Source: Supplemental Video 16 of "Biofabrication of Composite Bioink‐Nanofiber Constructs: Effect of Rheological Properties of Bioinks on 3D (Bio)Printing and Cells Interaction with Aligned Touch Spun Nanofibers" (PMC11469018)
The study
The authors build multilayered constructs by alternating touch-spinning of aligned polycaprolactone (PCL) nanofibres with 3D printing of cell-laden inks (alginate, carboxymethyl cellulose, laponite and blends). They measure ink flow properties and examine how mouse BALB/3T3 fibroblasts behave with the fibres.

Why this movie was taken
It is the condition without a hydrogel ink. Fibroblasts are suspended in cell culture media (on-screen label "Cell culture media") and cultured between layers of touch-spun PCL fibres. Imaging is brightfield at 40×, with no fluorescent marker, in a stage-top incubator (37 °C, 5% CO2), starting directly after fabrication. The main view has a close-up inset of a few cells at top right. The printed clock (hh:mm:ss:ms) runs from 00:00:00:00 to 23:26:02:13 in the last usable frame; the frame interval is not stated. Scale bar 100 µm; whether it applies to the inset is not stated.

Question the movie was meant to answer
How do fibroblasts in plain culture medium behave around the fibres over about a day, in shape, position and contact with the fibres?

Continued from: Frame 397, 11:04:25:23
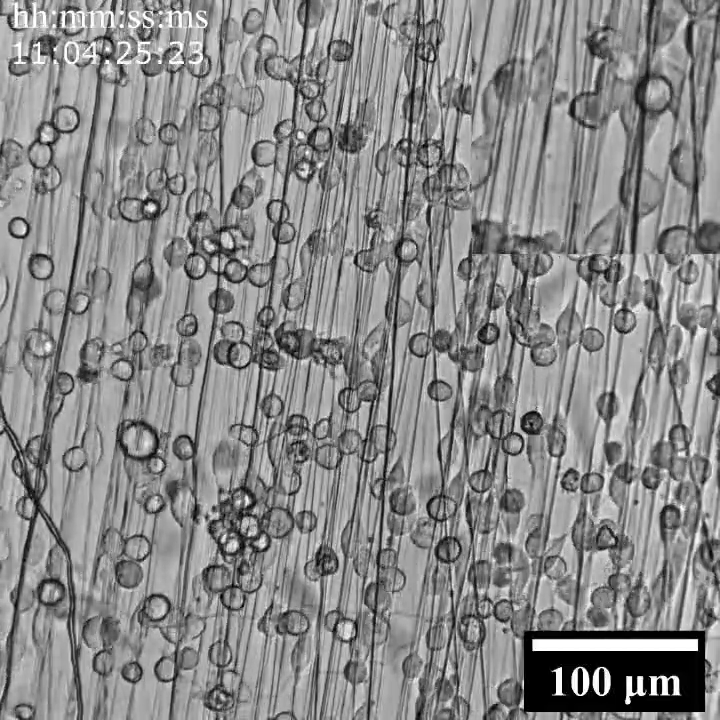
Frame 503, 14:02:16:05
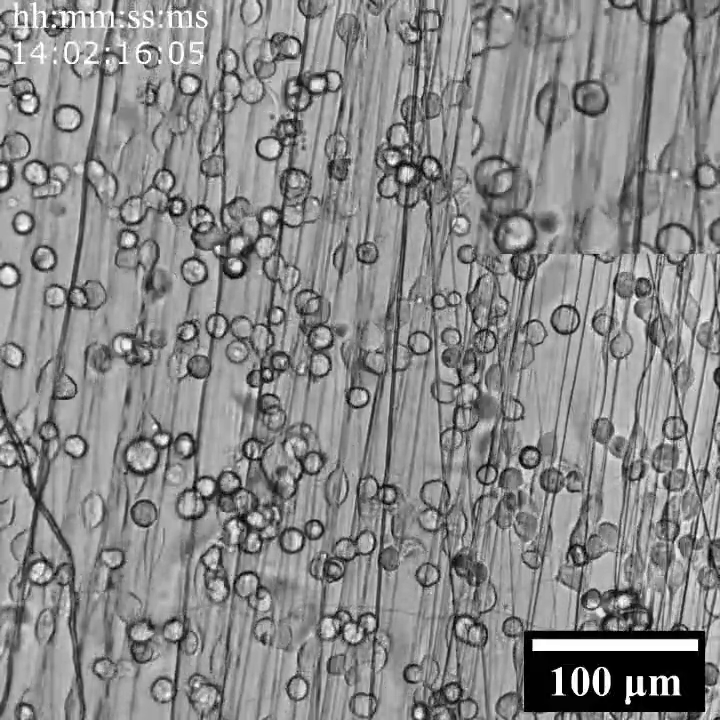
The unspread fibroblasts are gathering into clumps, while fibre-guided spreading makes little visible progress and some is undone. Below the inset, the late spreader is still long at 11:24, shortens by 11:45 and is a large sphere by 12:05, changing gradually enough to be the same cell rounding up as its end adhesions fail. It is briefly pointed at 13:15 and spherical again by 13:22. Its partner, round until about 12:50, tapers for a few minutes at 13:08–13:15, so neither cell's state is fixed.

A compact raised clump appears near the scale bar between 12:45 and 12:52 and stays. So abrupt an arrival suggests an aggregate drifting or rolling in rather than cells crawling together. Another forms left of the inset by 14:02. Cell–cell contacts, perhaps cadherins, may be substituting for scarce fibre adhesion; on unmodified PCL nanofibres, other fibroblasts also stayed small and rounded and adhered in groups at 24 h [PMC6523319]. Some lenses persist along fibres, but focus drifts slowly from about 12 h and favours the raised spheres, so their apparent takeover is not proof of mass detachment.

The central row of ragged cells breaks up around 12:00. Nearby, a pale granular cell at 12:31 has two undersized spheres beside it by 13:05, possibly large blebs or apoptotic fragments. The shrunken dark sphere shifts without fragmenting, so my suggestion that it was dying remains unconfirmed.

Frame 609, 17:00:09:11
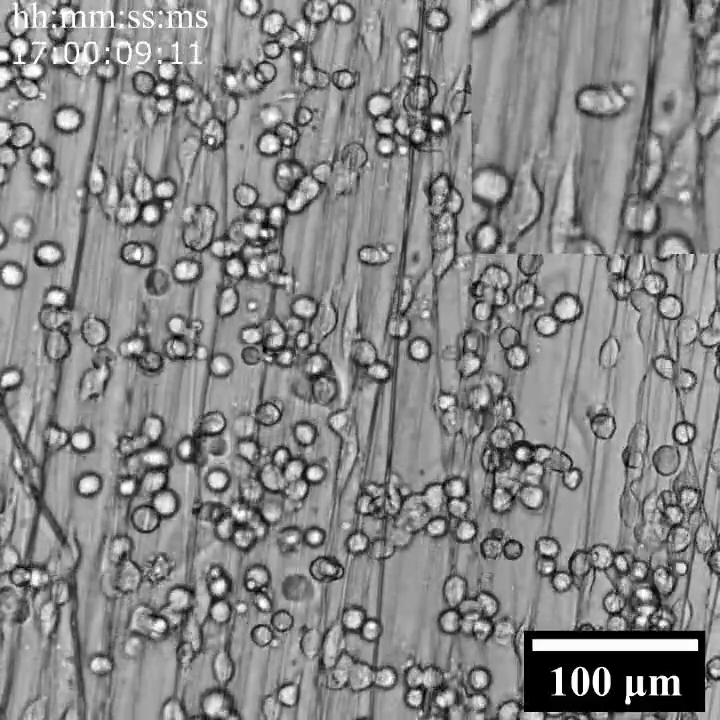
Individual fibroblasts still extend along fibres at 15 to 17 hours, but the extension is not always kept. In the open gap below the inset, a rounded cell is oval by 16:03 and a two-pointed lens along its fibre by 16:20, which it keeps to 17:00. Two large, pointed bodies also stand out along fibres lower in the inset between 15:59 and 17:00, although a pale, pointed body already lay there before 15:00 and drifting focus helps reveal them. Such cells have probably been accumulating adsorbed or self-secreted fibronectin until integrin adhesions could support protrusion.

The rounded fibroblast on the inset's thick fibre shows the opposite side. It is oval with a pale taper at 15:46–15:56, round again at 16:03–16:13, drawn out along the fibre at 16:20–16:30, and compact once more by 17:00 with a slender neighbour above it. Adhesions that form and fail under actomyosin tension would give these repeated cycles.

The dark-outlined inset sphere takes another course: it becomes oval by about 14:42–15:00 and has a lobe at one end from about 16:00. A tiny body beside that end was already there, separate, at 14:02 and comes to touch it by about 16:30, so not every apparent bud has to be the cell's own. The long axis lies across the fibres, so blebbing under cortical contraction fits better than contact guidance; death remains unproven.

Unspread cells still gather in clumps and irregular chains, including right of centre, while the aggregate near the scale bar loosens after 16:29. Their mutual contacts therefore remain rearrangeable.

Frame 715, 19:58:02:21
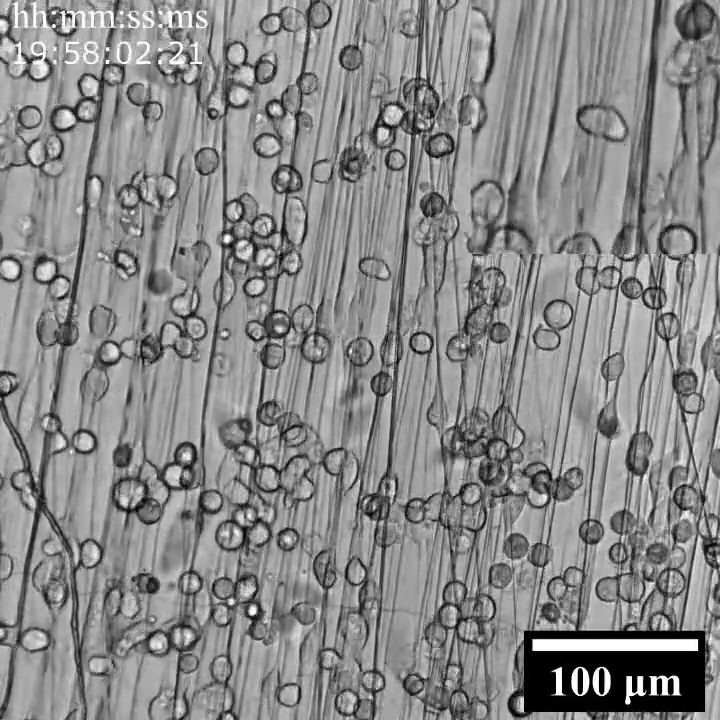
Anchorage to the fibres is still being lost and regained, cell by cell, at 17 to 20 hours. In the open gap below the inset, a lens-shaped fibroblast shortens to a plump body at 17:40, is long again at 18:00, lens-shaped at 18:20, a sphere at 18:24–18:31, pointed again by 18:41, slender by 19:11 and plumper by 19:58. Its end adhesions probably failed under actomyosin pull and then re-formed, several times. Mitotic rounding is unlikely, because the fully spherical phase lasts only about 10 minutes and no daughters appear. Lower in the gap, a dark-edged cell goes from nearly round to a teardrop with a tail drawn along the fibre by 19:11–19:24, so dark, compact cells are not necessarily dying. Its dark, two-lobed neighbour is tapered at 19:24 but blunt by 19:34.

The inset's oval cell carries buds until about 19:00 and has a smoother outline by 19:11, but the focus changes sharply at that moment, so this interval cannot show whether the buds were withdrawn or merely hidden.

Unspread spheres below the inset briefly join into a long arc at 18:27, then part, while one touching pair lasts throughout. The sharper fibres and greyer cells after 19:00 reflect refocusing, so the fading of spread bodies is not evidence of detachment.

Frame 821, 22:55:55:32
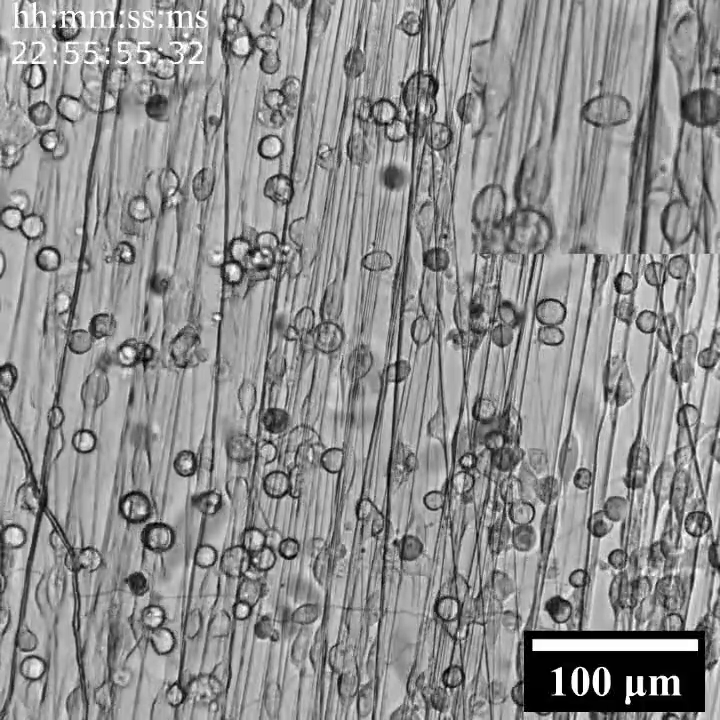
Fibroblasts are still extending along the fibres at 20 to 23 hours, while others remain spherical and only loosely placed. The dark, two-lobed cell right of the open gap is blunt at 20:28, tapers by 21:55 and has a long point along its fibre by 22:25 that it keeps, probably through integrin adhesions that now withstand actomyosin pull. Slender bodies also emerge nearby as the clumps thin, although refocusing after 20:45 helps reveal them.

In the gap, a held cell and a loose one can be told apart. A small round body lies over the lower cell at 21:38–21:55, moves out beside it from 21:59 and hangs at its side until about 22:25, while the spindle keeps its ends on the fibres. The round body then passes back across, probably weakly attached to the spindle itself. From 22:42 the spindle becomes a broad, angular body, and by 22:55 it lies against the lengthened upper cell, so it has probably pulled in or slid along the fibres rather than let go.

Below the inset, the lower member of the lasting pair carries a ragged bud from about 21:05 to 22:00 and is smooth by 22:25, although debris on the fibre beside it could contribute. The inset's oval cell pushes out a lobe at 20:18–20:58, has another at 21:52 and is smooth from about 22:05 onward. Its renewed and withdrawn lobes support reversible blebbing, with refocusing a partial confound.

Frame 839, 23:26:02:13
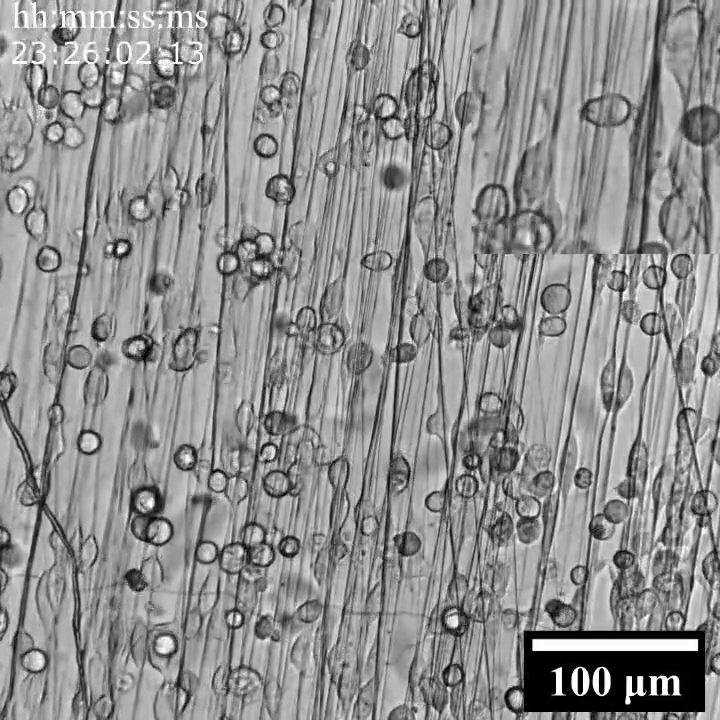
After almost a day, some fibroblasts are still consolidating their hold on fibres while many remain spherical. In the open gap, the two cells that had come together settle side by side: from 23:02 they form two halves along neighbouring fibre lines, and by 23:26 the outline they share is smooth and pointed at both ends. Integrin adhesions at the ends of each, pulled taut by actomyosin, would give this shape, with cell–cell contact perhaps holding them together. One divided-looking cell wrapping the fibres is less likely, because the two bodies were separate at 22:42–22:56.

The dark cell to the right keeps its long point while its lower lobe shifts aside, suggesting that the lobe is a separate, loosely attached cell. Two large spheres at lower left draw together and form a cluster with a third.

The inset's oval cell remains mostly smooth and lies across the fibres. Contact guidance in plain medium is thus real but slow, reversible and incomplete, probably limited by adsorbed ligand and direct fibre contact. This matches other work in which fibroblasts on unmodified PCL nanofibres were still small, rounded and grouped at 24 h, with spreading delayed up to three days [PMC6523319].

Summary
BALB/3T3 fibroblasts with no gel around them settle into a mesh of PCL fibres, and some then convert from spheres to fibre-aligned bodies. At 0:00 all are rounded. The fibre layer fills over about 20 min, probably by sedimentation, though focus contributes. First tapered cells appear at 20–27 min and clear spindles by 43–50 min; a few cells instead flatten as pale sheets between fibres. By 2:24–3:48 lenses and spindles lie in file along the fibres. Adsorbed or secreted matrix protein probably engages integrins, and actin protrusion then follows the narrow track while actomyosin keeps the body taut; the movie shows only the shapes.

From about 6 h conversion slows and many cells stay spherical, shifting and joining loose clumps that are prominent at 14:02. A minority become ragged and granular from 3:31 on, and two smooth cells break up within about 15 min at 6:26–7:16, so some unspread cells are probably dying. New extension continues at 9:50–10:04, 16–17 and 20–23 h, while other cells lose tails or round up. At 23:26 pointed cells and spheres coexist, so anchorage is selective, slow and reversible. On unmodified PCL nanofibres, other fibroblasts were likewise rounded and grouped at 24 h, with spreading delayed up to three days [PMC6523319].

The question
Partly answered. In shape, fibroblasts go from uniformly round (0:00) to a mixture of spheres and fibre-aligned lenses or spindles (3:48, 23:26). In position, many anchored cells keep their places for hours, whereas unspread cells shift and regroup (3:48, 14:02); sustained crawling along fibres is not established. In contact, tapering onto fibres and holding that form, as in the dark cell right of the open gap from 22:25 to 23:26, strongly suggests adhesion, but brightfield overlap cannot prove it. Repeated refocusing, a slow focus drift from about 12 to 19 h and field shifts prevent reliable counts of spread cells. In the companion movies with alginate plus carboxymethyl cellulose, with or without laponite, cells hardly move late on and no comparable rows of fibre-aligned spindles are evident, consistent with gel holding cells off or away from the fibres; those fields differ in cell density and focus, so the comparison is only qualitative.

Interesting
1. Neighbouring fibroblasts differ in when they spread and for how long: one of a touching pair elongates at 9:50–10:04 while its partner stays round, then rounds up itself by 12:05, and the partner tapers briefly at 13:08–13:15. Local ligand, fibre contact or cell state could decide, but the reversals argue against a fixed difference between the two sites. The difference is fairly certain, its cause unknown. Fibronectin-coated versus uncoated fibres, with paxillin imaging in 3D, would test it.

2. Extended fibroblasts repeatedly shorten or round up, then lengthen again (inset, 5:19–6:02; thick fibre, 15:46–17:00; open gap, 17:40–19:11). Adhesions may be failing under actomyosin pull. Confidence is moderate to good, because several cells do it; in the gap the fully spherical phase lasts only about 10 min without daughters, which makes mitosis unlikely. Tracking labelled nuclei and actin, with and without mild myosin inhibition, would test the cause.

3. Membrane blebbing seems to have two outcomes. Some cells bear lobes that later smooth (inset oval cell, 20:18–22:05; perhaps the lower pair member, 21:05–22:25), while others become granular and never recover (upper left, 7:03–7:16; below the open gap, 6:26–7:00). Anoikis is a plausible cause of the second. Confidence is low to moderate for reversal, because focus changes, and moderate for breakdown. A membrane label with annexin V and caspase-3 reporters would distinguish them.

